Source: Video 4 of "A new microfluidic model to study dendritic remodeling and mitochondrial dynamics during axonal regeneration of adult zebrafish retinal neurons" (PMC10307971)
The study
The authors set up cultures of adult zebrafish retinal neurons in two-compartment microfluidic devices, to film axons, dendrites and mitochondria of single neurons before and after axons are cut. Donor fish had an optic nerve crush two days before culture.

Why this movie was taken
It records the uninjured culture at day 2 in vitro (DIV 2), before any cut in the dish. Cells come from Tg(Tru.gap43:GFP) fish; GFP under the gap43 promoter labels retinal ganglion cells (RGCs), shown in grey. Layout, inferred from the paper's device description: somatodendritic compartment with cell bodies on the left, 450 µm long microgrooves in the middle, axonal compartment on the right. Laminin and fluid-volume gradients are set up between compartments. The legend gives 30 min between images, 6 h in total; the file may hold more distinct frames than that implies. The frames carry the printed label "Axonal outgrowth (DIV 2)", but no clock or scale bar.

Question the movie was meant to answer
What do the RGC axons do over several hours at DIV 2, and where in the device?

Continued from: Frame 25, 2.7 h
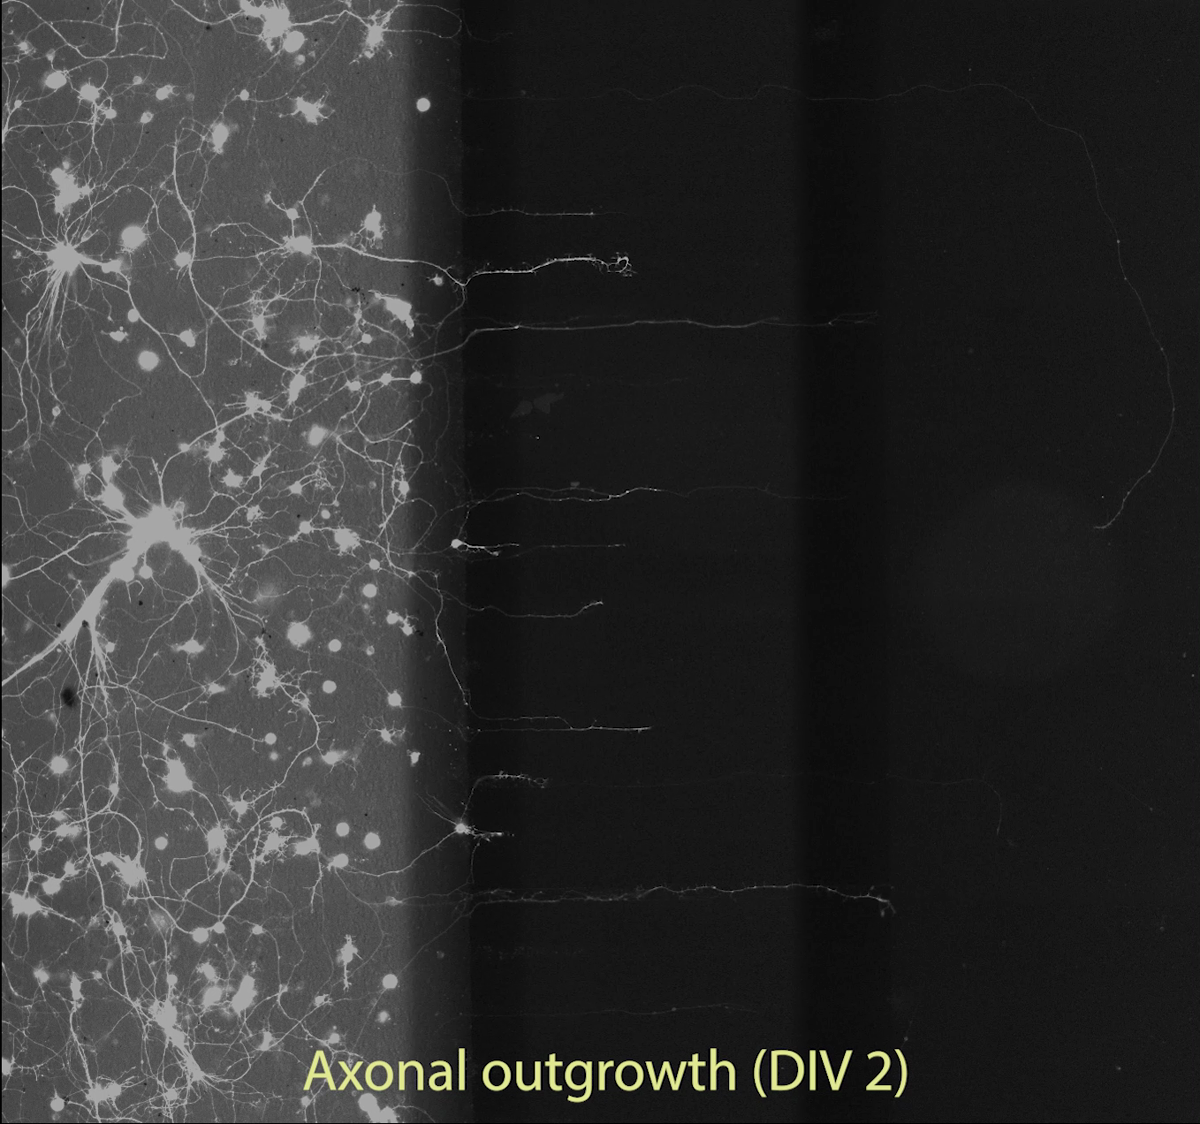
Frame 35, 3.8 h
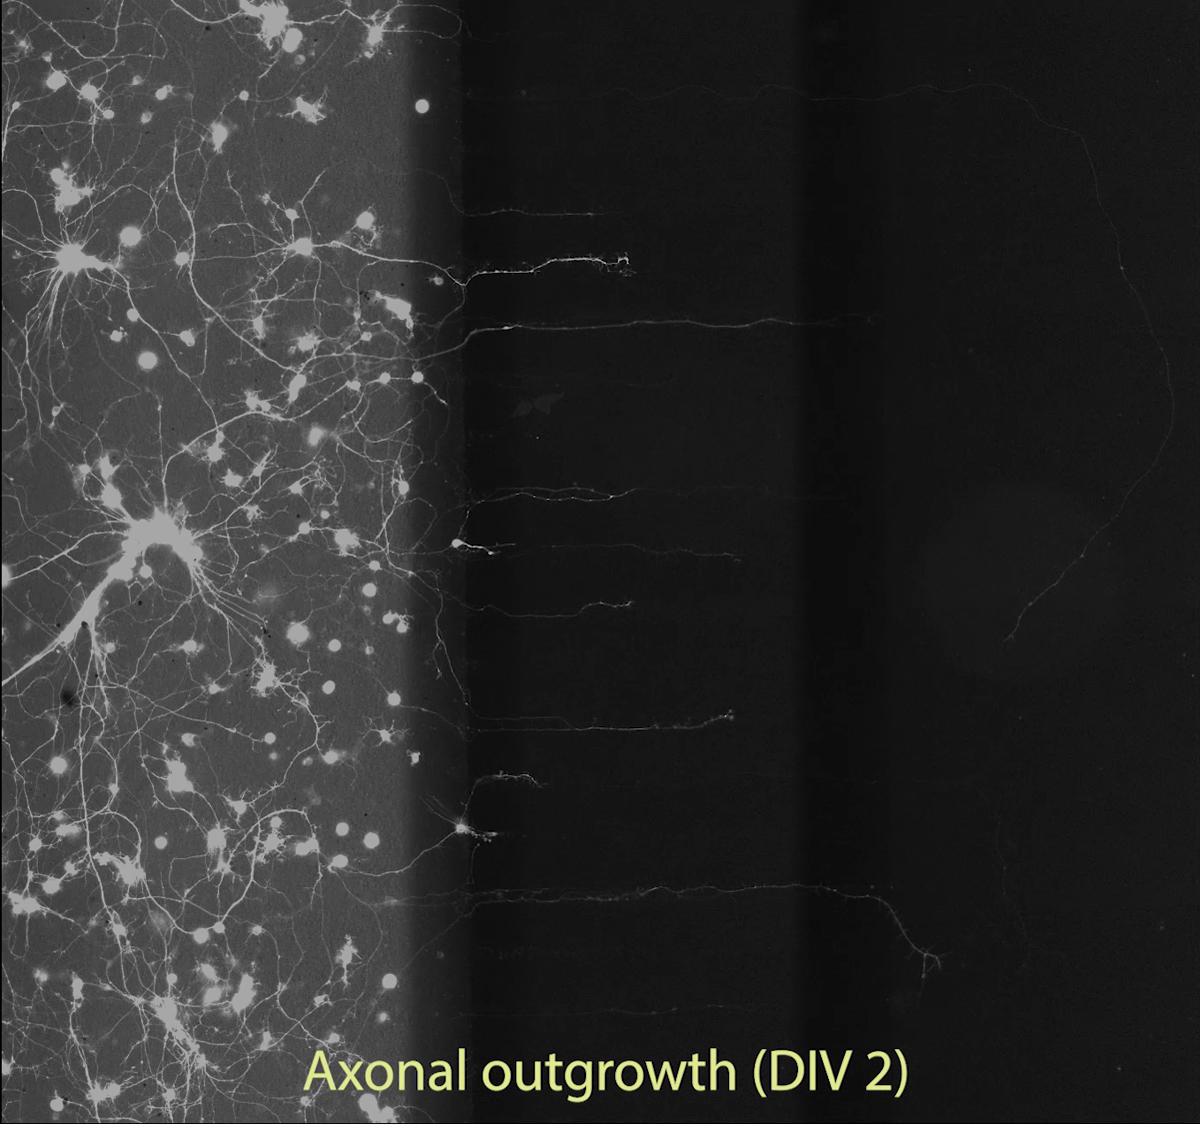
Outgrowth is now strongest in the axons already past the exit and in a few recent groove entrants; this interval spans two imaging steps, about an hour, so its gains are roughly twice those of a single step. The lower bundle commits to the axonal compartment: it bends diagonally, gains about 80 µm and ends in a forked tip, probably because growth cone parts grip laminin separately. The leading axon adds about 155 µm, still curving back toward the grooves, so its pace has eased. The faintest axon beyond the exit grows roughly 140 µm: it leaves its old course, which had curved back toward the grooves, angles outward instead and forks. Retracing was therefore partial, and the same axon chose differently on its second pass, which argues against one fixed cue setting every turn.

In the grooves, one faint entrant gains about 125 µm, and the follower, whose tip has broadened, about 90 µm, now well past its neighbour and so no longer needing it as a substrate. A third gains about 30 µm. The broad-tipped entrant and the elaborate tip stay stalled; the receding bright segment slips back only about 30 µm.

New neurites also appear from the largest soma cluster and from a cell beside the grooves, so sprouting continues.

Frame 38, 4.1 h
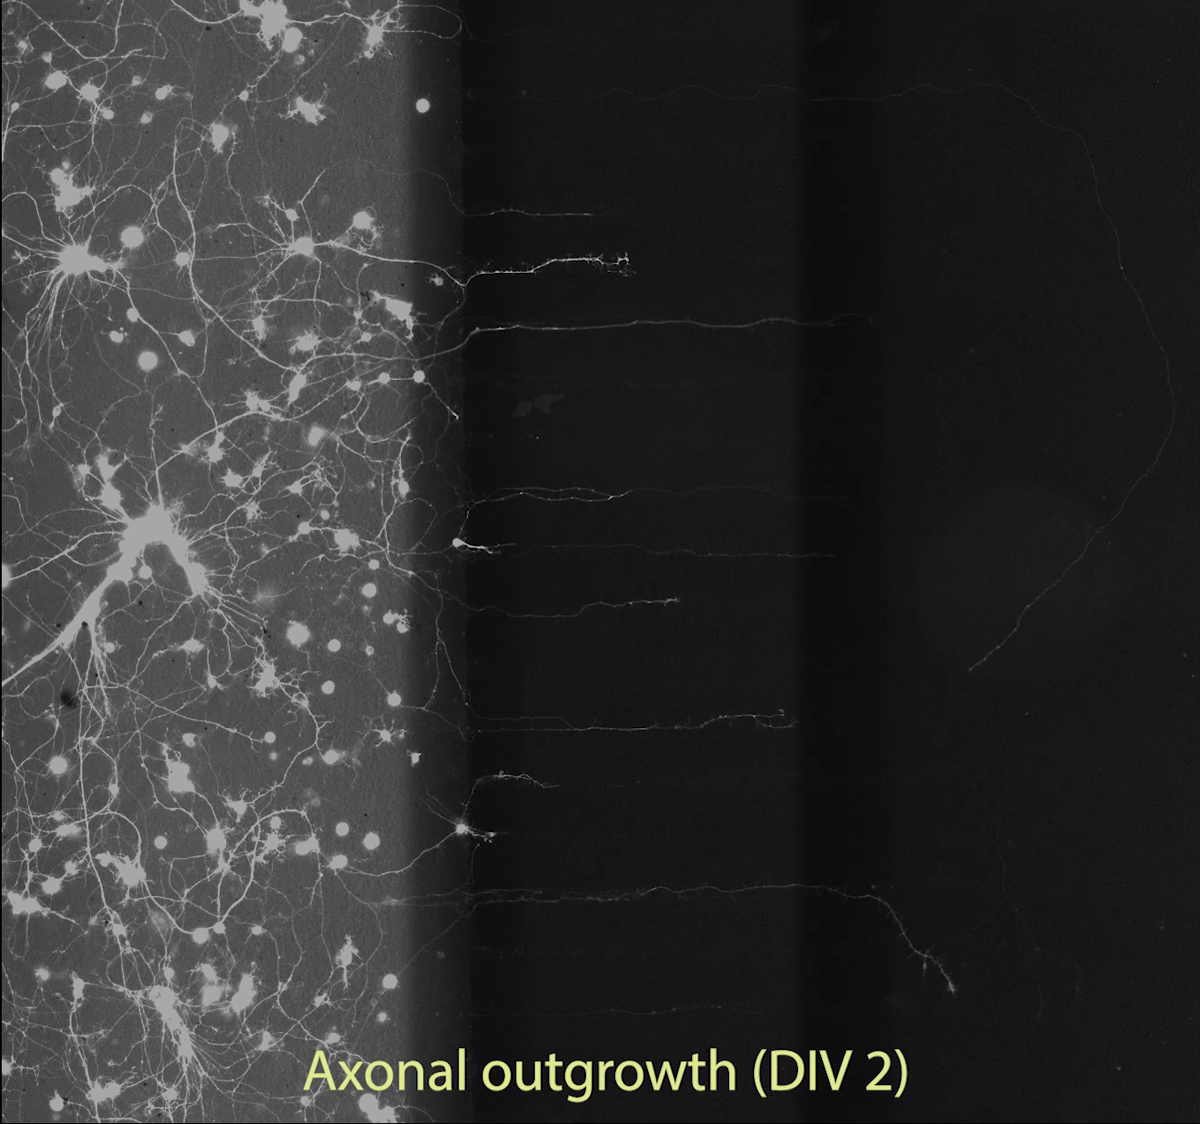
The RGC axons keep growing, but the largest gains now lie inside the grooves. In this single half-hour step, the faint middle entrant adds about 110 µm and nears the exit, the follower about 65 µm with its tip still splayed, and a third about 50 µm, more than it managed in the previous hour. The leading axon gains about 50 µm, straightening toward the groove side; its last two steps were each about 75 µm, so it is slowing.

Two forks meet different fates. The lower bundle extends one branch about 40 µm while the other is reduced to a short side spur, repeating the leading axon's selection of one branch, probably through microtubule capture. The faintest axon beyond the exit instead lengthens both of its branches, each by about 50 µm, so winner-takes-all selection is not obligatory. The broad-tipped entrant edges forward about 15 µm, so its stall may have been a pause; the elaborate tip stays stalled.

The largest soma cluster pushes out a lobe along its fan of straight neurites, gathering their bases, where a smaller cluster merged earlier. Tension from anchored neurites could pull somata that way, though active migration along the neurites would look similar.

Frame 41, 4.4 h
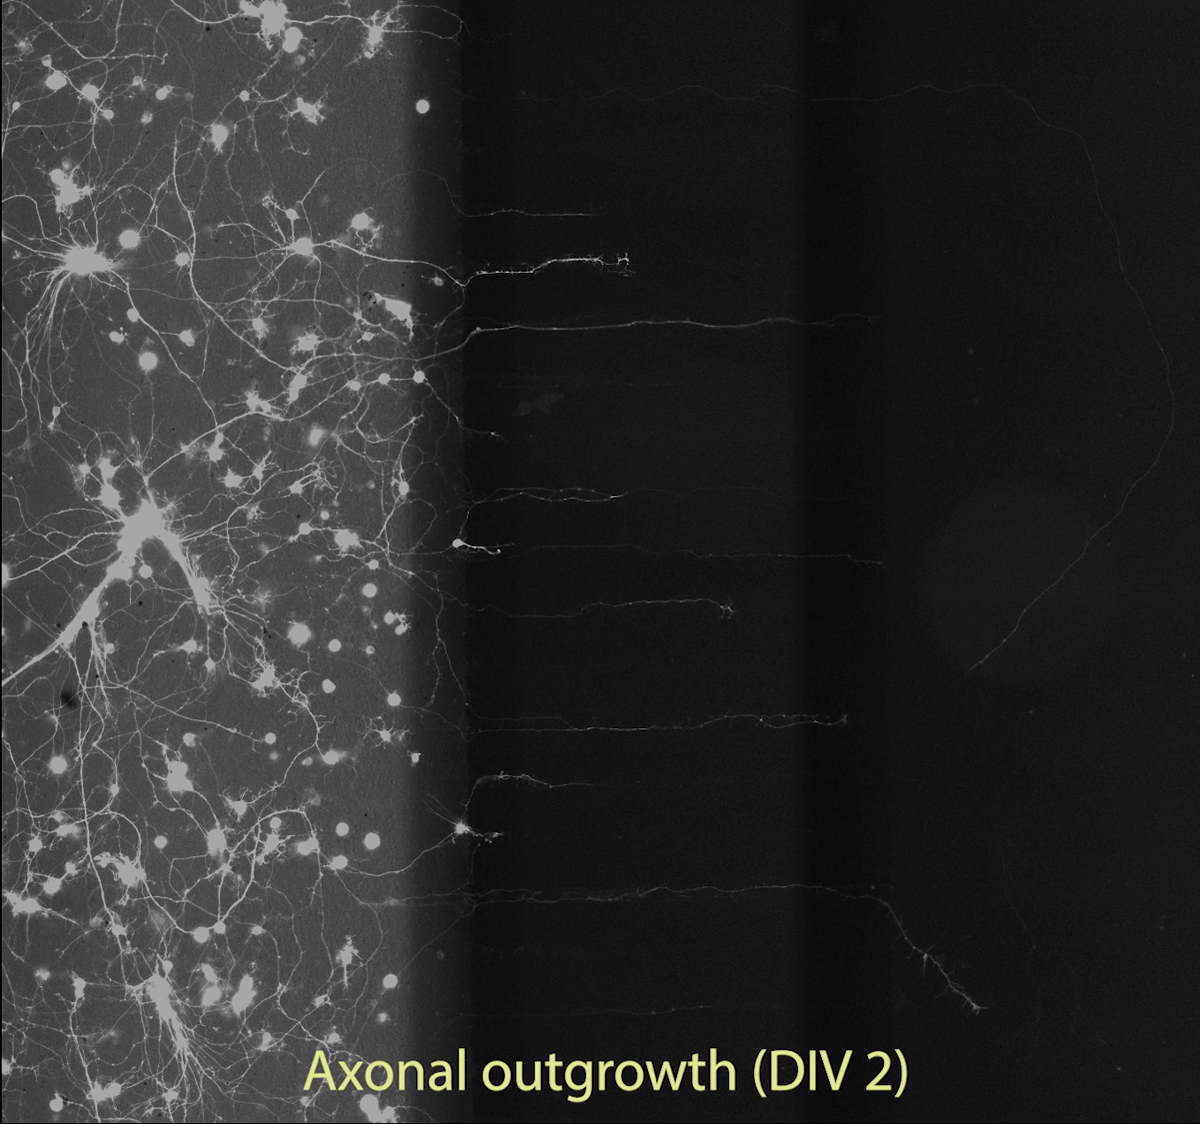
The RGC axons swap roles: the leading axon pauses for the first time, its tip unmoved in the axonal compartment, while other axons keep advancing. Its growth cone has probably lost traction or is sampling locally, since growth elsewhere argues against a culture-wide slowdown. The faintest axon beyond the exit still extends both branches, each by about 50 µm, so paired branches can be maintained for at least an hour of imaging.

Inside the grooves, the faint middle entrant, the follower and the third entrant each gain roughly 50 µm, bringing the middle one to the exit. The third's slim tip splays as it advances, probably as the growth cone widens its search. The broad-tipped entrant adds about 35 µm, confirming a pause; broad tips therefore predict slowing less well than I suggested. The lower bundle extends about 40 µm on its diagonal path. Another axon crosses from the boundary into a groove, so recruitment continues. The elaborate tip and the receding bright segment hold nearly still.

The largest soma cluster's lobe narrows and reaches about 20 µm farther along its neurite fan, consistent with traction or active migration.

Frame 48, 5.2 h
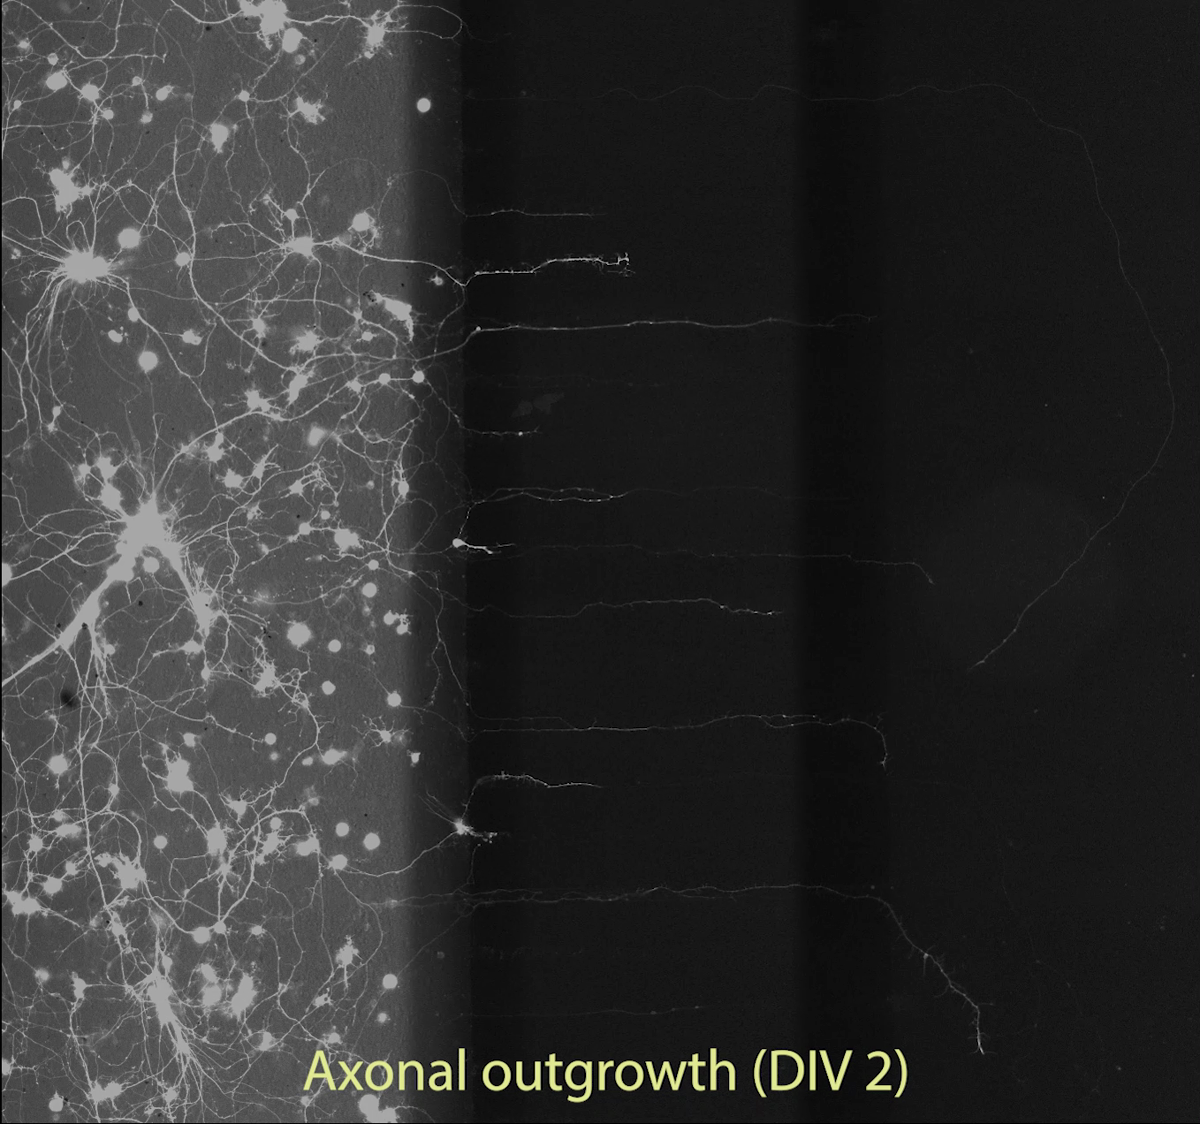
The RGC axons leaving the grooves share a turning bias. The faint middle axon emerges, gains about 60 µm and bends. The nearer splayed-tip axon reaches the exit and makes an almost right-angled turn, adding about 90 µm as it runs along the exit edge, while the lower bundle gains about 50 µm and steers further round the same way. All three turn clockwise as displayed, like the leading axon's long arc. A shared laminin or flow cue could do this, but neurons on flat substrates are known to grow neurites clockwise because growth cone filopodia rotate like a right-handed screw (PMC5736583), so an intrinsic bias is plausible. I read the leading axon's reversal as local contacts overriding a gradient; intrinsic turning would explain it equally well. The faintest axon's outward swing at its fork shows that any such bias can be overridden. The leading axon stays paused, while both of the faint axon's branches keep lengthening.

Inside the grooves, the other splayed tip slims and advances about 55 µm, suggesting that splaying was temporary exploration. The newest recruit adds about 40 µm; the elaborate tip remains stalled.

The soma cluster's lobe moves about 20 µm farther, leaving neurite strands behind, again consistent with traction or migration.

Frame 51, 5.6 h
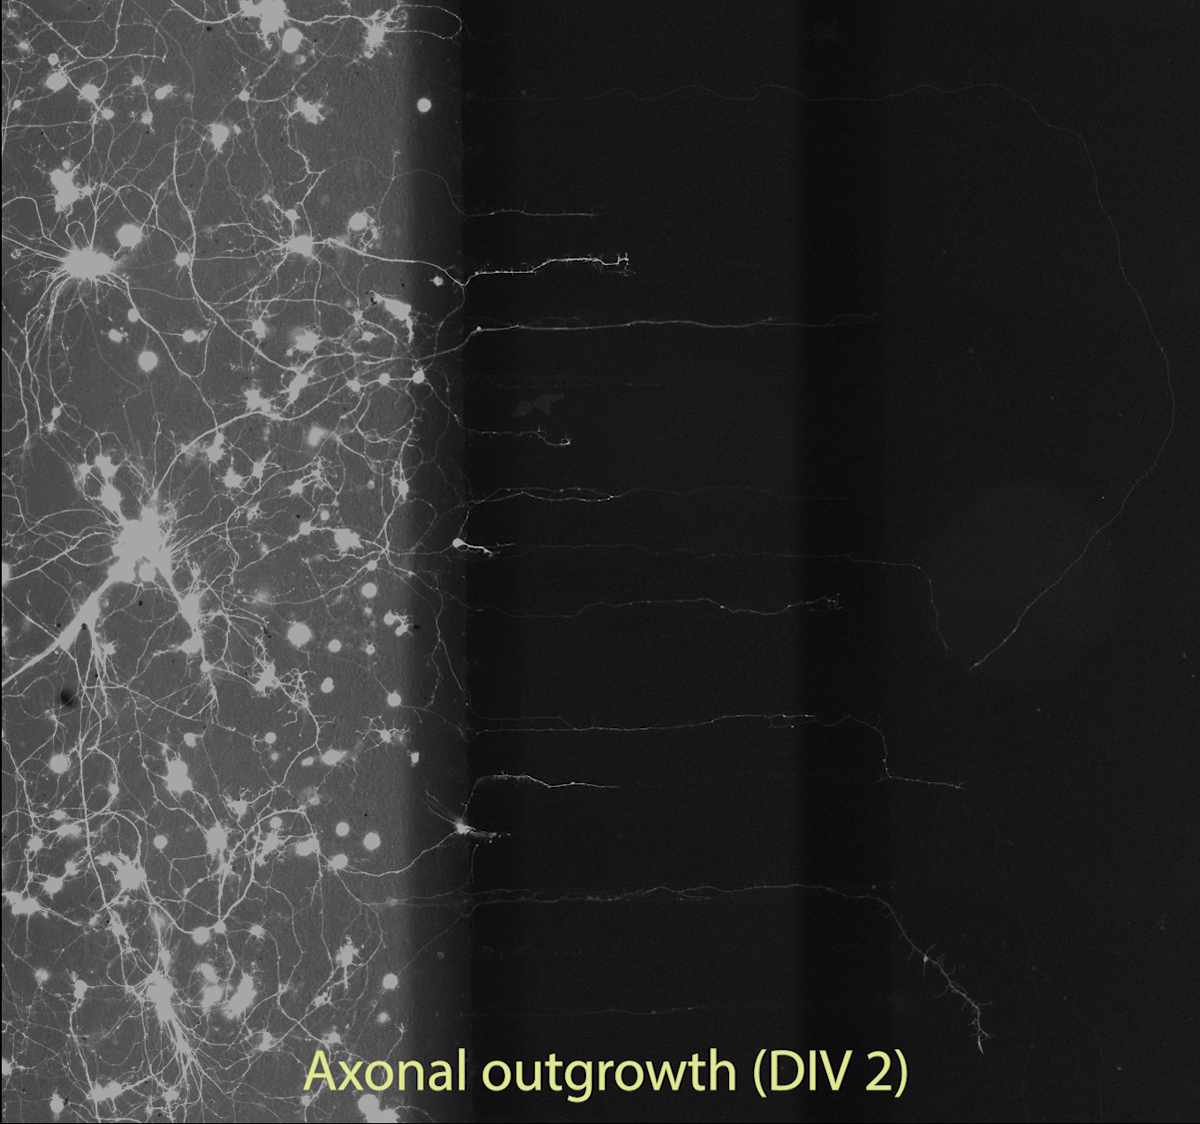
The RGC axon that turned almost at right angles on leaving its groove now joins another axon. It had run along the groove exit until it met the faintest axon, which emerges from the neighbouring groove, and there it swings outward and gains roughly 90 µm lying on that axon's track. Contact with the older axon probably redirected it: RGC axons are known to follow earlier ones, as later-born axons follow pioneers in the zebrafish retinotectal tract (PMC3510048), presumably through adhesion between their membranes. The guiding cue here is therefore probably local rather than a shared bias. The faint middle axon still curves clockwise, adding about 70 µm and nearing the paused leading tip, so an intrinsic bias remains possible for it. The faintest axon's two branches grow on and reach the edge of the filmed area.

The lower bundle's tip also pauses while carrying short side processes, probably as its growth cone samples locally. Inside the grooves, the third entrant gains about 65 µm while splaying again, so splaying and advance can coincide. The newest recruit adds about 35 µm, its tip hooking; the elaborate tip stays stalled.

The largest soma cluster broadens and shifts about 10–15 µm away from the groove-exit side and down between its two arms, one swinging inward; contractile compaction and active soma migration could both do this.

